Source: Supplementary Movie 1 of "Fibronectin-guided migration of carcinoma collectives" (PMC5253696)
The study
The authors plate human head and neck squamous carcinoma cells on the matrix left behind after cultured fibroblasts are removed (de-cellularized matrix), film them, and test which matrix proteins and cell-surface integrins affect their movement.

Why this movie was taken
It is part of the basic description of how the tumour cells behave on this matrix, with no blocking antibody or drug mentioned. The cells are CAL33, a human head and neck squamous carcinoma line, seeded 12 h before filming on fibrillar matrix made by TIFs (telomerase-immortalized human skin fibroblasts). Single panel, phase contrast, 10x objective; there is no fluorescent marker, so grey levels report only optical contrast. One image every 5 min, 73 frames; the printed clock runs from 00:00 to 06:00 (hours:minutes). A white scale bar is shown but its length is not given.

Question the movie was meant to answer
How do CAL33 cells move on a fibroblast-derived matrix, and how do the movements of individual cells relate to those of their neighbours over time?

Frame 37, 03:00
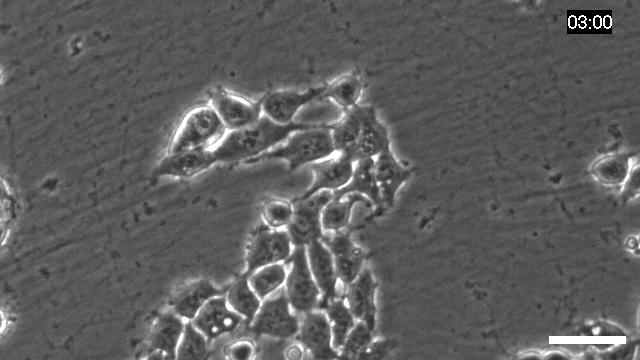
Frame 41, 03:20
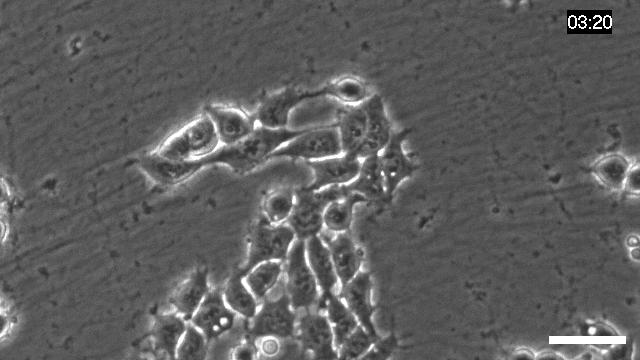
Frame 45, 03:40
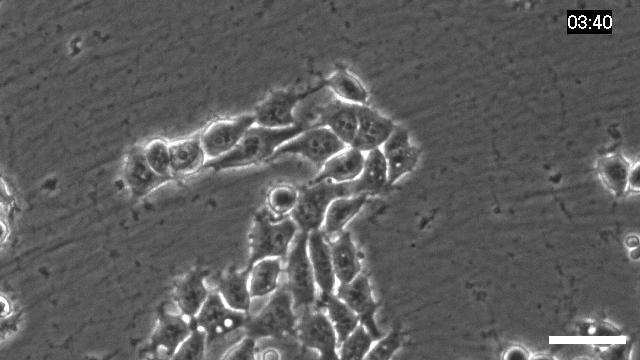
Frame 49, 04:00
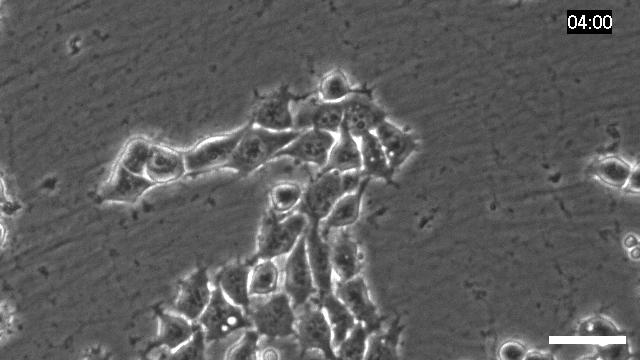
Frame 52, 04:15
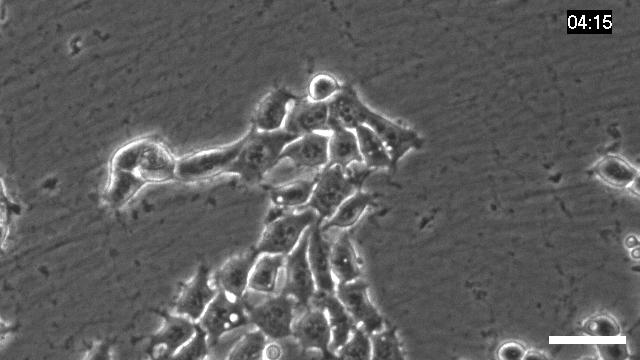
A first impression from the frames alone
A healed gap leaves a weak seam that reopens in the same place. Seen: an opening bridged by a thin process persists from about 02:55. A lamella from the cell behind then crosses it, and the two cells meet near 04:00. Their new border does not become a fine line. It stays a thick bright slit for over an hour, and from about 05:20 an oval gap opens at what appears to be the same border. The gap partly shrinks by 06:00. The notes describe the first opening and the oval gap separately and do not link them. Inference: lamellipodial closure may restore overlap or contact before a load-bearing cadherin junction matures, so the tissue would keep a local mechanical memory of an earlier rupture. A bright slit can also be a phase halo between two thick cell edges, so brightness alone does not prove weak adhesion.

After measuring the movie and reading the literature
A closed gap between two cells opens again
In one moving strand of tumour cells, a hole is closed when a cell spreads across it, and about 80 minutes later a new hole opens along that fresh border; but the first hole lay between a different pair of cells, and four other equally bright borders nearby stayed closed.

A strand of CAL33 cells bends and stretches over fibroblast matrix. The first reader linked two holes in it: one that closes near 04:00 and one that opens at 05:20, and proposed that a healed break leaves a weak seam. The tests that this idea needs, labelled junctions and matched reopening rates, cannot be run on this film. The counts that can be made do not favour it.

The sequence itself is real, as one event. A hole of about 950-990 px sits behind the upper follower cell in frames 38-42, crossed above by a thin tether. A lamella from the mid-strand cell behind fills it and meets the follower at frames 48-50. Their border brightens to near saturation and stays so until frame 64. At frame 65 an oval opens along it, reaches about 580 px at frame 68 and shrinks to about 350 px by the end. The stage is steady, so drift cannot explain this.

The story of a healed rupture fails on cell identity. In the early frames the follower's neighbour is the cell at the far end of the tether, and the first hole grew out of their border. The follower and the mid-strand cell had no visible contact before the lamella arrived. The oval therefore opened a first-time contact, about 45 px from the centre of the first hole.

Brightness does not mark a weak seam. All four other bright borders measured had peaks of 244-255 against 253-255 here, and none opened along its full length by the end, although clipping limits the comparison. Of two borders seen to close, one reopened; the other stayed joined along its main seam for about 170 min, with a bay coming and going at its lower end. The border that gave the first hole opened with no earlier healing on film.

The simplest account is contact turnover between moving cells. The two edges moved apart by about 16 px between frames 64 and 67, and the nuclei separated from 46 to 66 px by the end. Whether margins drew back first is unresolved: two hand readings of the nuclei at frame 66 disagreed, 45 against about 51 px. Adhesion and tension are untested.

The two antibody movies offered no traceable border. The passages and Figs 3-7 examined report no gap opening or closing. In endothelium, repeated cycles of contact, rupture and protrusion are already filmed and modelled. What is left is one unlabelled example in a carcinoma strand.

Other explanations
1. Immature junction at a healed border ('weak seam'), about 0.15.
- For: the order of events, and opening of a contact only about 80 min old.
- Against: 1 of 2 traced healed borders reopened. The other, U-N, pale until about frame 37 and closed by about 38-39, stayed joined along its main seam for the remaining 34 frames or so (170 min), although a separate bay came and went at its lower end. The F-T border, joined since frame 1 as far as the film shows, also went from bright slit to gap with no earlier healing seen. And the first gap was between other cells. These counts are too small to give rates.

2. The contact never sealed: F and M1 only abutted or overlapped with a narrow slit throughout, about 0.1.
- For: the saturated 5-7 px slit.
- Against: 4 of 4 other bright borders match it and stayed closed. Phase halo alone can give it, and clipping hides differences.

3. The oval is a thin lamella or a vacuole, about 0.05.
- For: core grey (about 103) is slightly above substrate.
- Against: it is smooth, rimmed by both cells, and dims toward substrate level as it widens. Its texture correlates 0.52-0.58 at frames 67-68 with frame 15, when the spot appeared bare. That test is weak: the bare control gives 0.81-0.91 and some cell-covered frames reached 0.86 by chance.

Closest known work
Nearest: PMC9675837 (opened). In HUVEC monolayers gaps form where cells retract, actin-rich protrusions restore contact, and the authors' model and movies show repeated cycles of protrusion, adhesion, strengthening and rupture. Same: close-then-open sequence by protrusion and later parting. Differs: endothelium with labelled VE-cadherin. What is left as new is only one unlabelled example in a carcinoma strand on fibroblast matrix.

PMC12454053 (opened): gap/JAIL cycling, in which diluted VE-cadherin gives gaps that lamellipodia close. Different cell type and a TNF-alpha stimulus.

PMC6497229 (opened): spontaneous endothelial gaps, their frequency and lifetime, favouring three-cell vertices. No test of memory at healed borders in the passages read.

PMC4480700 (opened): CAL33 on the same kind of fibroblast matrix has reduced intercellular cohesion and lower Src-family activity than on plastic, so loose contacts are expected here. No gap dynamics in the passages read.

PMC12410839 (abstract only): ruptures of invading cancer strands, concerning cell dissociation rather than reopening.

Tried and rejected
Flood-fill of gap area leaked into the background; hand polygons used instead. Substrate-texture correlation was too non-specific to prove bare substrate. Slit brightness as a marker of weak adhesion: rejected, 4 of 4 other bright borders match. Margin retraction before stretch: dropped after a second reading of the nuclei disagreed with the first. Other movies gave no testable border.

